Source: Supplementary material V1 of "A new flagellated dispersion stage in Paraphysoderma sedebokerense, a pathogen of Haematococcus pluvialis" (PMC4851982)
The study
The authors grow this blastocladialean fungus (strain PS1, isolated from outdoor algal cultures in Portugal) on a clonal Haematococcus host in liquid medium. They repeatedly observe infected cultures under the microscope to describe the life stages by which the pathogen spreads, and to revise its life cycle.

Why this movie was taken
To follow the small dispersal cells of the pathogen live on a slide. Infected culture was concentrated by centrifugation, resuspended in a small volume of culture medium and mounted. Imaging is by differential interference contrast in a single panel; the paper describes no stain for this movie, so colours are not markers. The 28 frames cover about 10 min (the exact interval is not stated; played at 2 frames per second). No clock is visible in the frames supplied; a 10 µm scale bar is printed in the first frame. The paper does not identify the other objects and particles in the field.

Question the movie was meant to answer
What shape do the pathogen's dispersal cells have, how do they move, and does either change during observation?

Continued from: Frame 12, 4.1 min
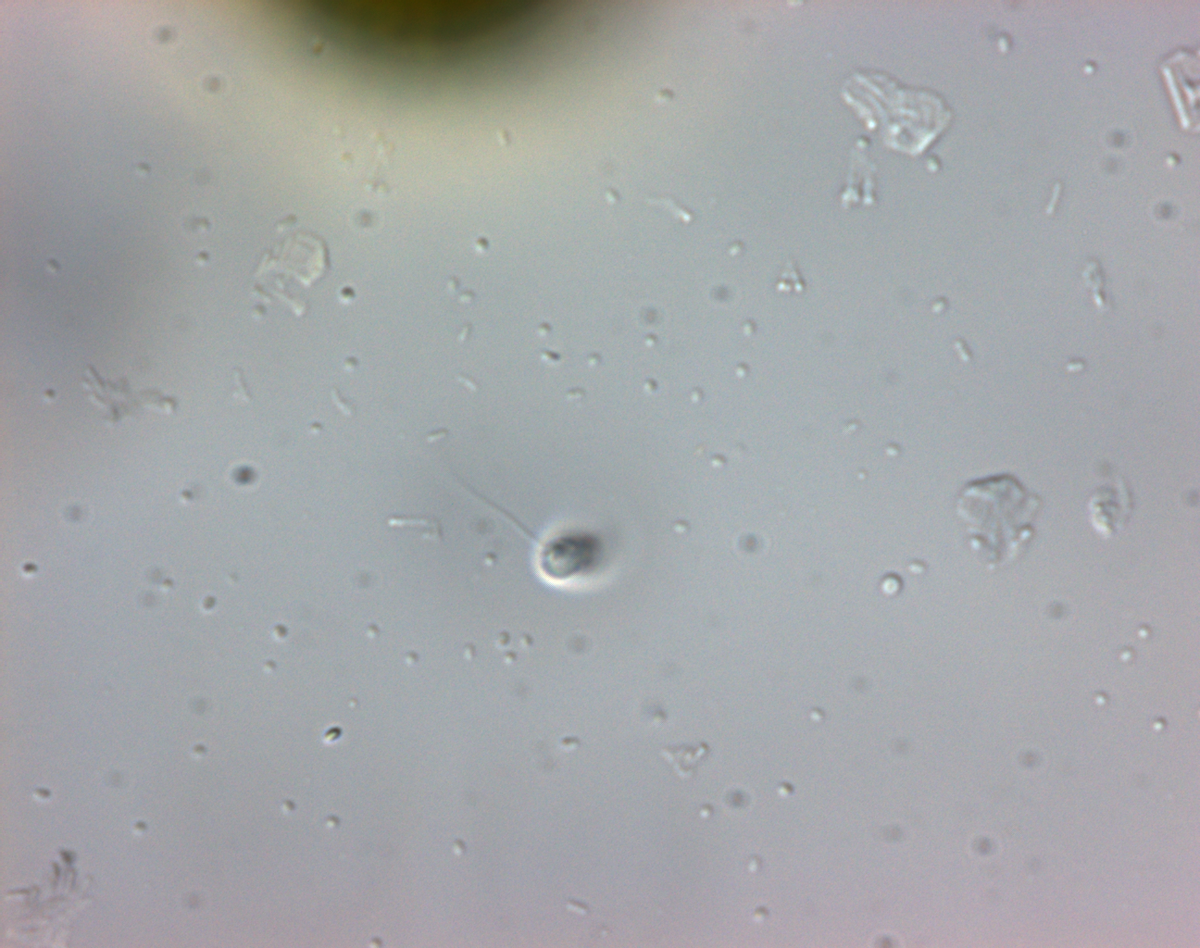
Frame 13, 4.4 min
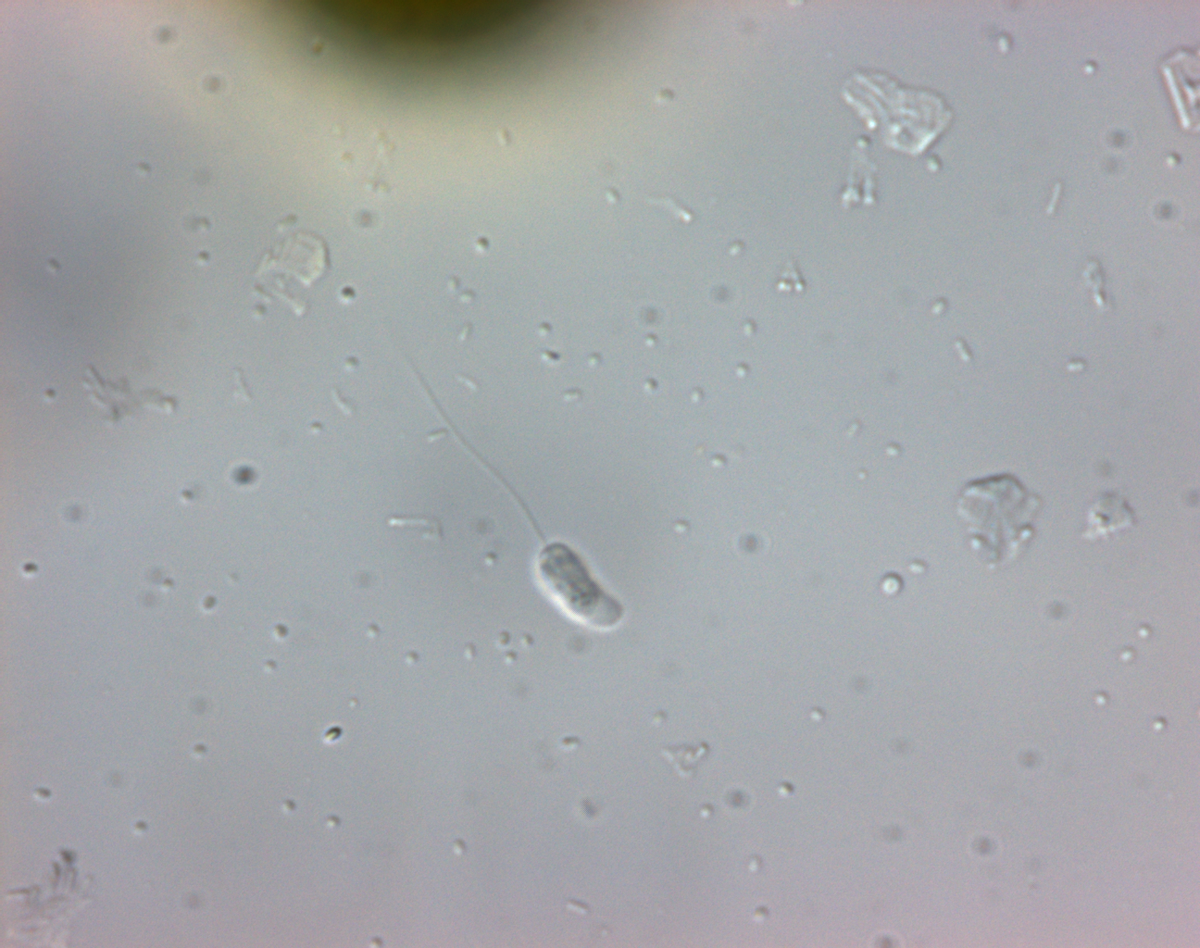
The cell swings its front back into the plane of view and stretches into a slender cylinder 7-8 µm long, about as long as its most elongated form at 2.6 min. Its flagellar end stays almost fixed relative to the still particles, so the body pivots and elongates about its rear rather than crawling away. A smooth, granule-free lobe about 2 µm long now caps the front and bends slightly to one side, while the granular cytoplasm stops sharply behind it. Probably an actin-rich cortex excludes the organelles there, although a pressure-driven bleb would look similar.

The sharp front supports the earlier tilt reading. The 5 µm length at 4.1 min was therefore probably foreshortened, so part of the lengthening since then is reorientation rather than growth of the pseudopod.

The flagellum is traceable for about 18 µm again, which argues against shortening. It lies in a shallow double curve that may be a slow or stalled bend, but it shows no sign of propelling the cell.

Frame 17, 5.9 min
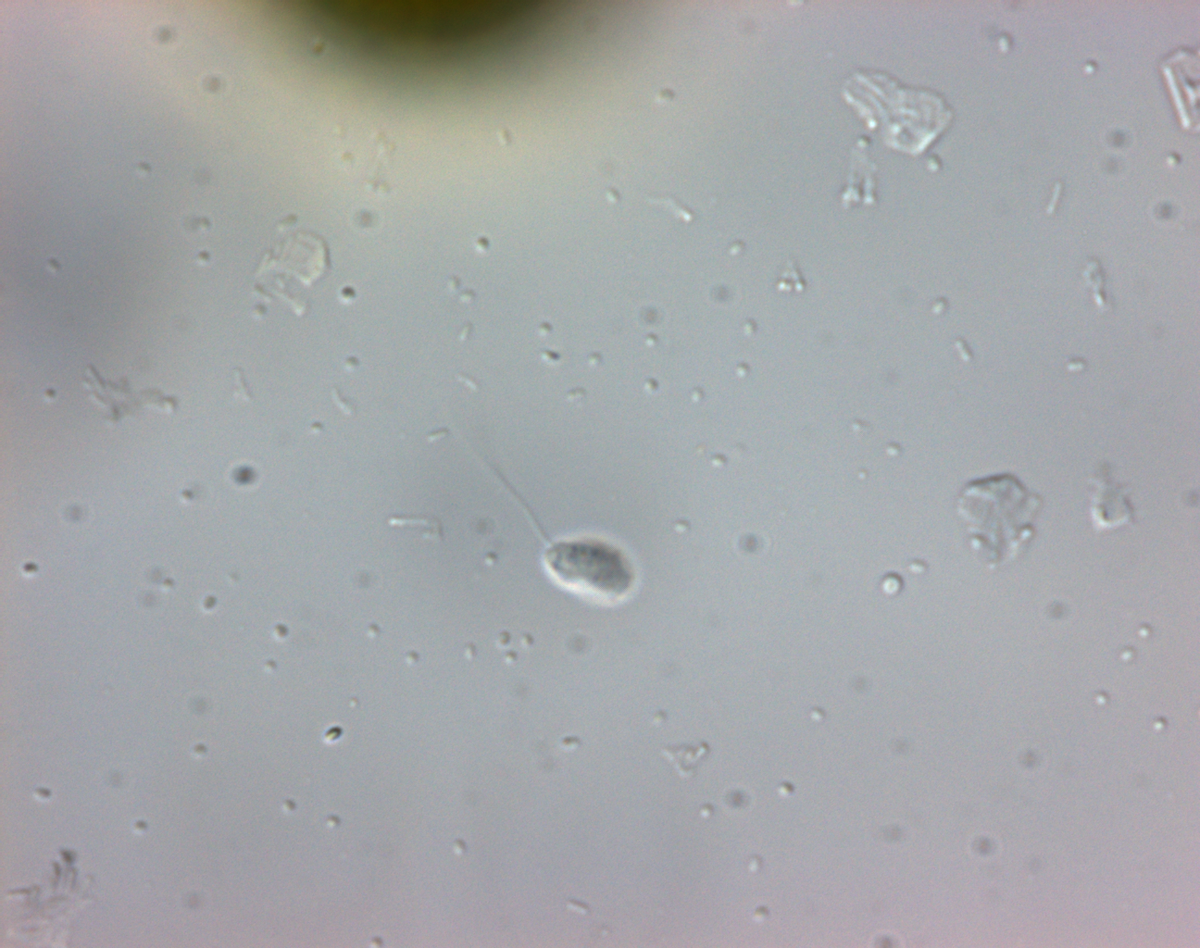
The cell keeps its elongated form and clear front lobe for over a minute, then loses both the lobe and its heading abruptly. From 4.4 to 5.6 min the body stays in place at about 7 µm long, and the lobe keeps its length of nearly 2 µm ahead of a sharp granule boundary. It changes only in shape, sprouting a small point at one corner and losing its sideways bend until it lies in line with the granular body. A front this stable suggests that protrusion and contraction are balanced, or that the cortex there is simply quiet.

In the last half-minute the front swings about 25-30° and the cell becomes a broader bean, 6-7 µm long, with granules nearly reaching its tip. The flagellum's insertion moves only about half a micrometre, so this is again reorientation rather than travel. Collapse of the lobe's cortex would let granular cytoplasm flow forward, and one-sided contraction could bend and swing the body. The front edge is soft, though, so a residual cap may lie out of focus.

The flagellum keeps its shallow curve through the stable phase, consistent with the stalled bend suggested earlier, then straightens. It now fades after about 10 µm, as at 4.1 min, so tilting again is likelier than shortening.

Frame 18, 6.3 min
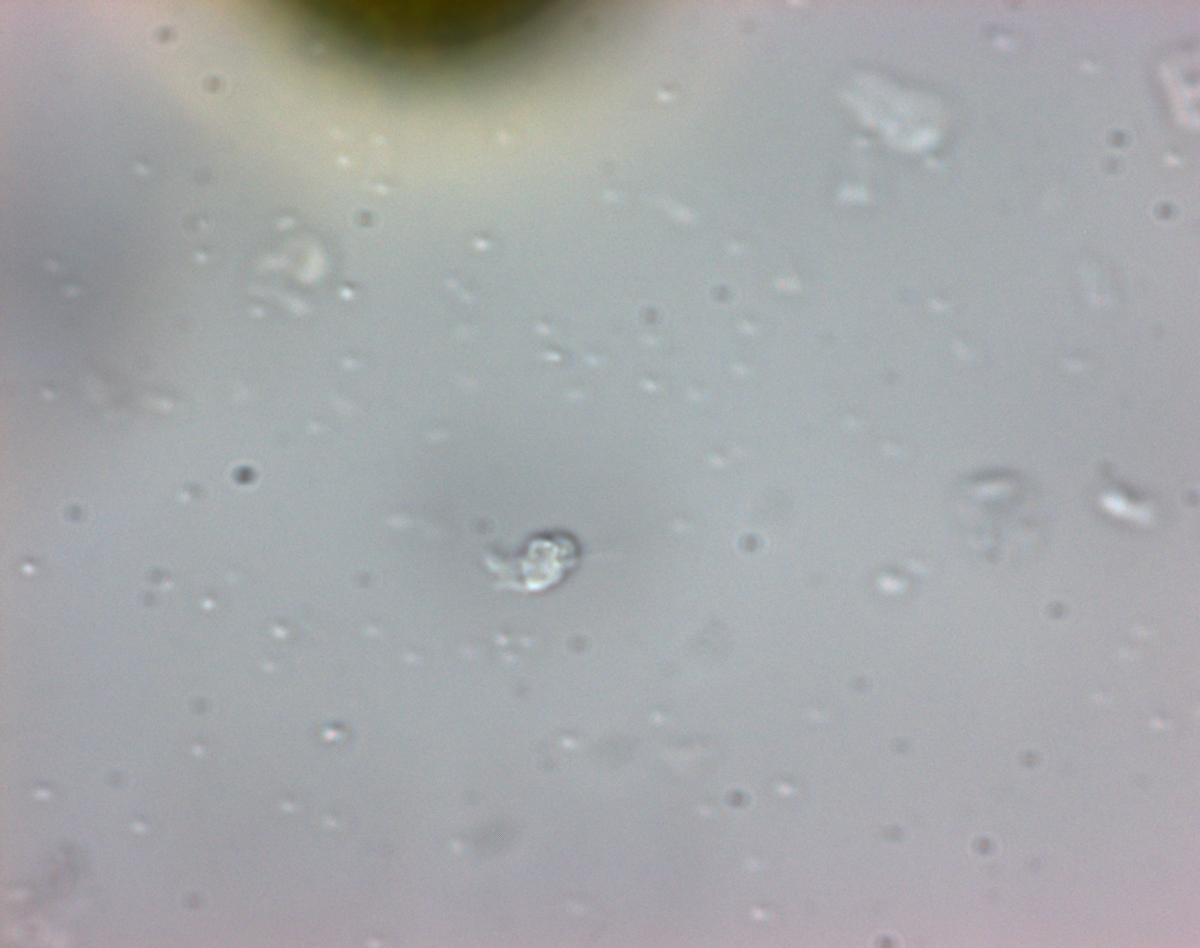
The cell reorganizes more drastically than at any earlier step, exchanging its bean shape for a rounded, lumpy body about 4-5 µm across with a forked pair of thin projections about 3 µm long. These spread on the side where the flagellum trailed in the last frame, and the body has shifted about 3 µm that way while nearby particles kept their positions. The projections are probably pseudopods driven by actin assembly at two competing fronts, with cortical contraction rounding up the rest.

A faint thread, traceable for only about 3 µm, now leaves the body well over 90° from the flagellum's last direction. It is probably the flagellum, which would mean the cell has turned over or swung its insertion around, ending its pivoting about a fixed rear. A retraction fibre would look similar, so continued attachment is likely but unproven. As at 2.6 min, a large reorientation coincides with a flagellum visible only near its base. A brief bout of beating between frames could produce both, but tilting out of focus would look the same.

The particles have blurred while parts of the cell stay sharp, so focus lies at a different depth; the brighter granules and the rounded compartment need not be new.

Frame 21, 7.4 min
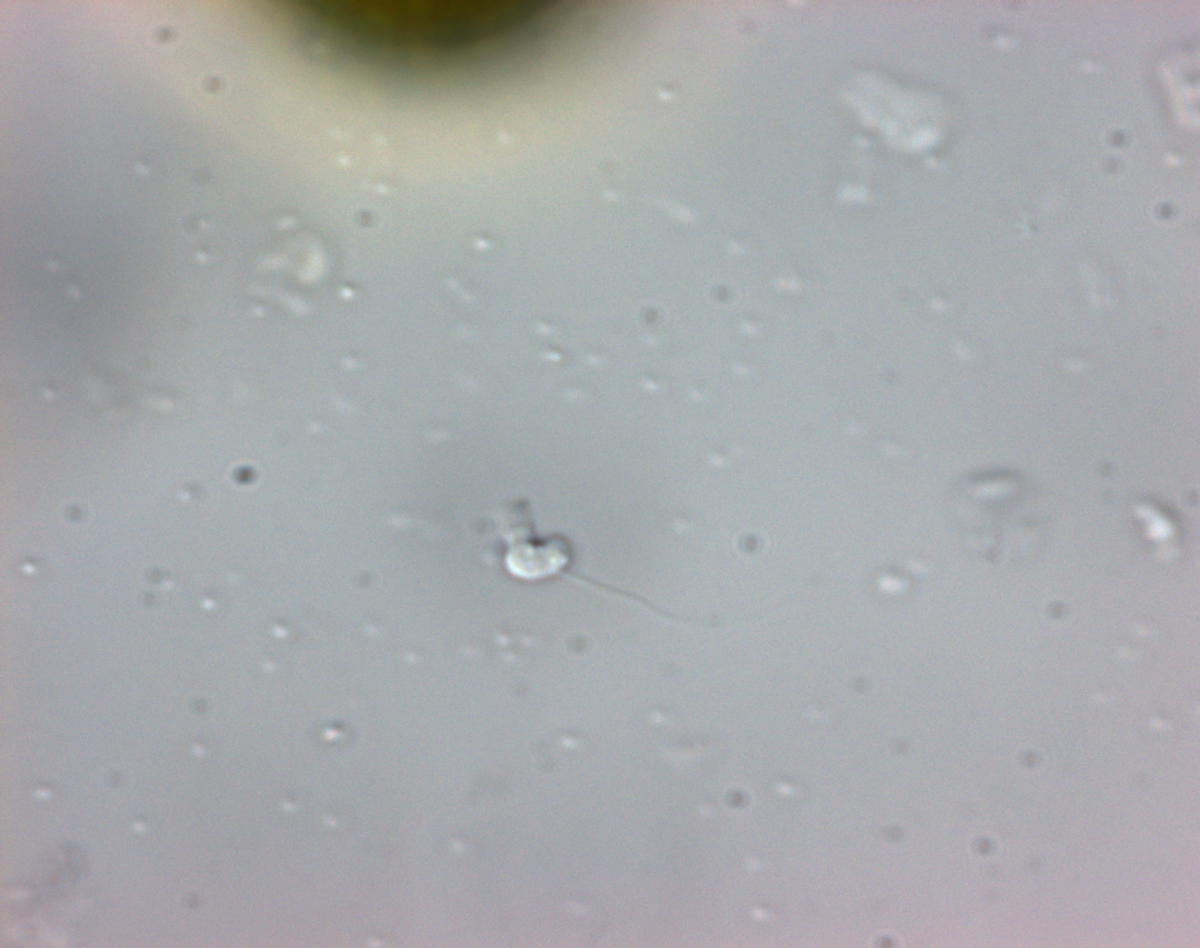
The cell withdraws its forked projections, forms one lobe and then swings or replaces it, all without travelling. By 6.7 min the body has rounded to about 4 µm and the forked projections have shortened into a hazy tuft. By 7.0 min a single blunt, clear lobe extends opposite the flagellum. In the next 20-odd seconds a broad lobe about 3 µm long stands out roughly 50-55° away, and little is left at the old site. The flagellum's base turns about 25° in the same direction, so rotation of the whole cell accounts for perhaps half of the change. The rest could be the old lobe sliding along the surface, or its collapse as actin assembly or pressure opens a new site. The body stays within about half a micrometre of its place among the still particles.

The thread I could not identify at 6.3 min is the flagellum: it is traceable from 6.7 min and for about 17 µm at 7.0 min, so the cell did change its orientation and a retraction fibre is unlikely. It keeps a shallow double bend while swinging with the turning body, which looks more like passive trailing than beating.

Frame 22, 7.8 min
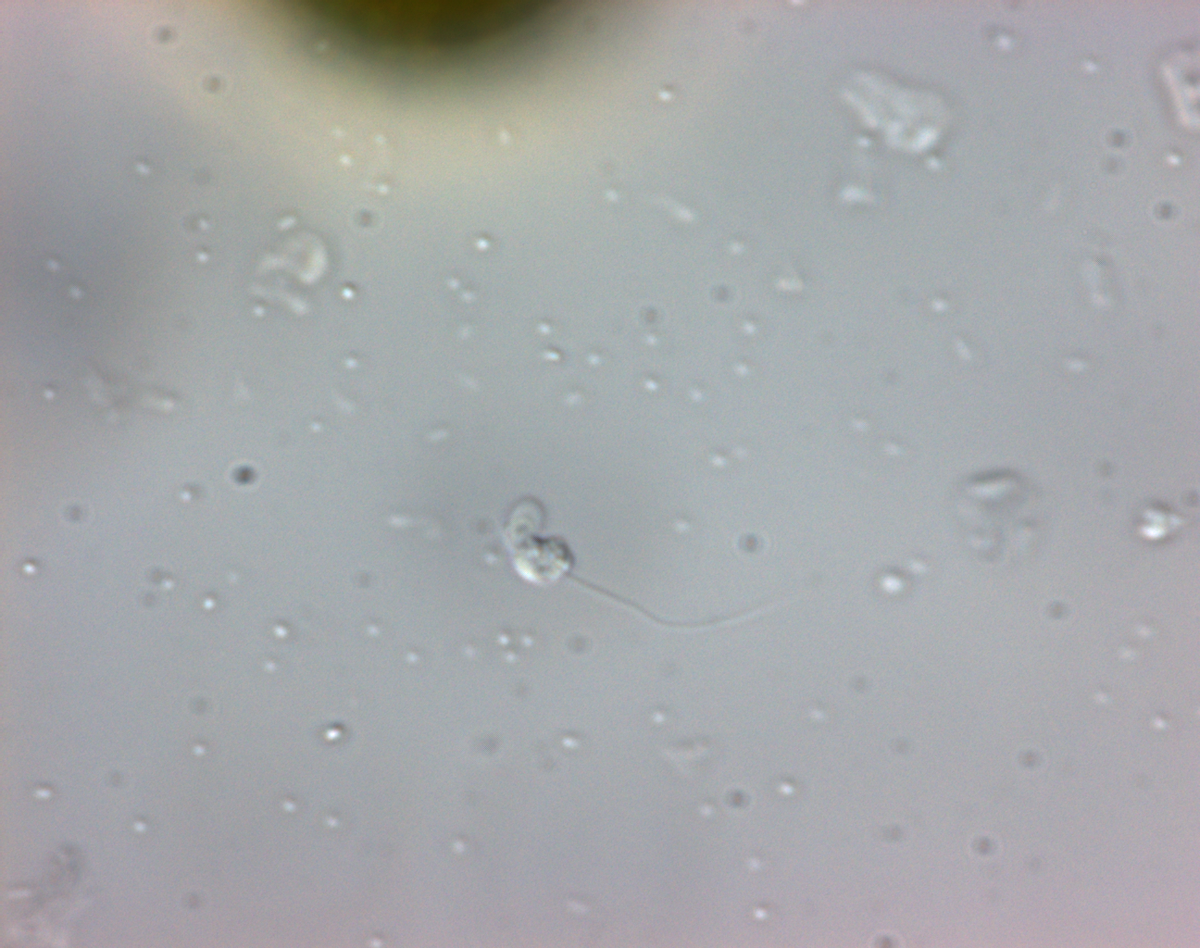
The cell holds its newest front instead of replacing it: the lobe stays on the same side and keeps its length of about 3 µm. It is now resolved as a smooth, rounded, largely granule-free pseudopod that joins the granular body along one flank and meets it at a notch on the other. Its apparent broadening may be partly due to the focus shift, which also sharpened the granules and particles.

Faint nested arcs lie inside the lobe. They could be cortical actin left behind by stepwise bleb expansion, as in other blebbing amoeboid cells, but surface folds or optical fringes could look the same. A dark spot at the lobe's base may be a granule or vesicle entering it.

The granular body looks rounder but shifts by only a fraction of a micrometre, so the lobe is not yet pulling the cell forward, probably because it has little grip. The flagellum keeps its insertion and shallow bend, and its far part is clearer, with no sign of beating or shortening.

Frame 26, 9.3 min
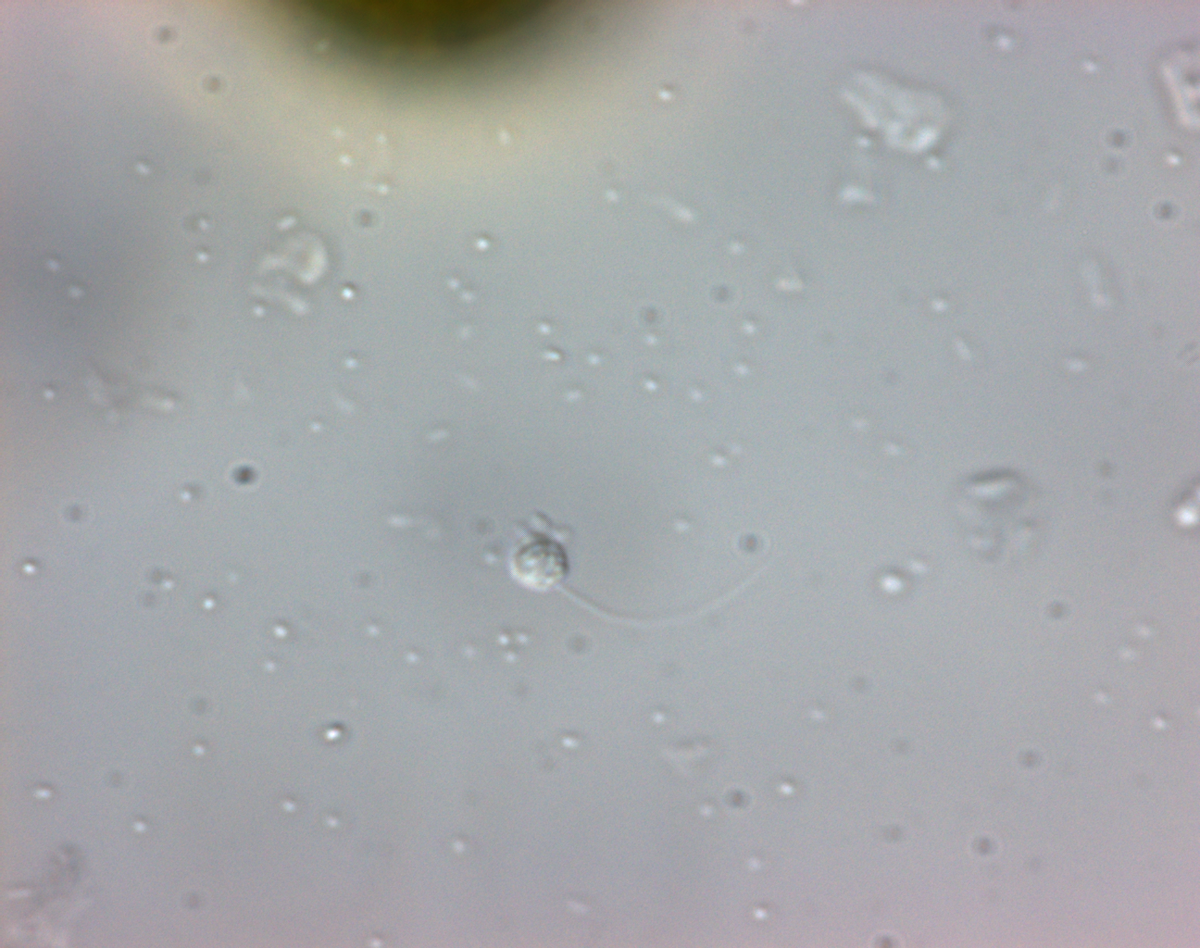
The cell takes back its single large pseudopod and, within the last 20-odd seconds, is left with a nearly round body, about 4-5 µm across, bearing a tuft of two or three short, clear projections on the same side. The lobe first rounded into a smooth ball joined by a narrow neck, then lengthened again on a broader base, and then shortened against the body before disappearing. A ball on a neck suggests a pressure-driven bleb, in which cytoplasm inflates membrane detached from its cortex; an actomyosin cortex then probably reformed and pulled it in. The projections could be membrane crumpled by that retraction or new small pseudopods; one small bulb already stood beside the shrinking lobe at 8.9 min. The forked projections at 6.3 min, which I read as competing fronts, may likewise have been retracting.

The body has barely moved among the particles, so this cycling gives no net travel. The second, probably amoeboid body behaves differently: since 7.8 min it has moved another 2-3 µm away and is reaching the edge of the field. The flagellum stays attached and traceable for about 17 µm; its far part swings several micrometres into one smooth arc, probably through slight body rotation or slow bending, without propulsive waves.

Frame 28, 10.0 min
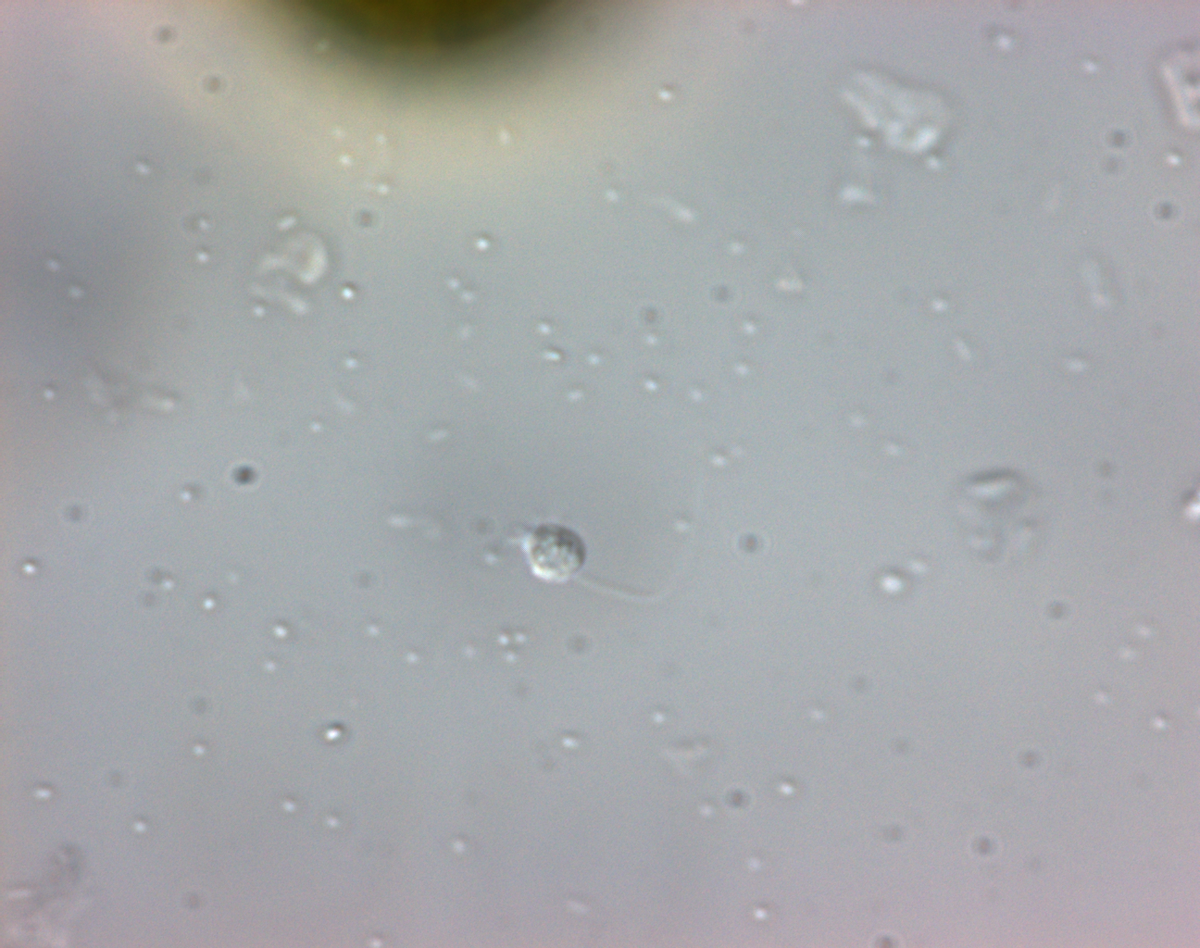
The cell finishes withdrawing its tuft and ends the movie as an almost smooth sphere, about 4-5 µm across, still flagellated. The projections first flatten against the body, leaving a thin shelf and a separate small spike at its flank. By the end the shelf is gone and only one or two thin spikes remain, about 30° around the surface from that flank spike. The simplest reading is that the flank spike persisted and slid slightly while its neighbours were absorbed, though a new spike cannot be excluded; the flagellum's insertion keeps nearly the same bearing, so the cell has not simply rotated. The body shifts about 1-1.5 µm away from the spikes, so they are probably retraction remnants rather than a leading front.

The flagellum, by contrast, bends quickly from a smooth arc into a hook, its far part swinging by several micrometres, then largely holds that shape while the end fades, probably out of focus. So sharp a bend with so little body movement suggests slow axonemal bending, so my passive-trailing reading was probably too simple. Rounding could precede encystment, but the cell has rounded and re-extended before, and neither flagellar loss nor wall formation is visible.

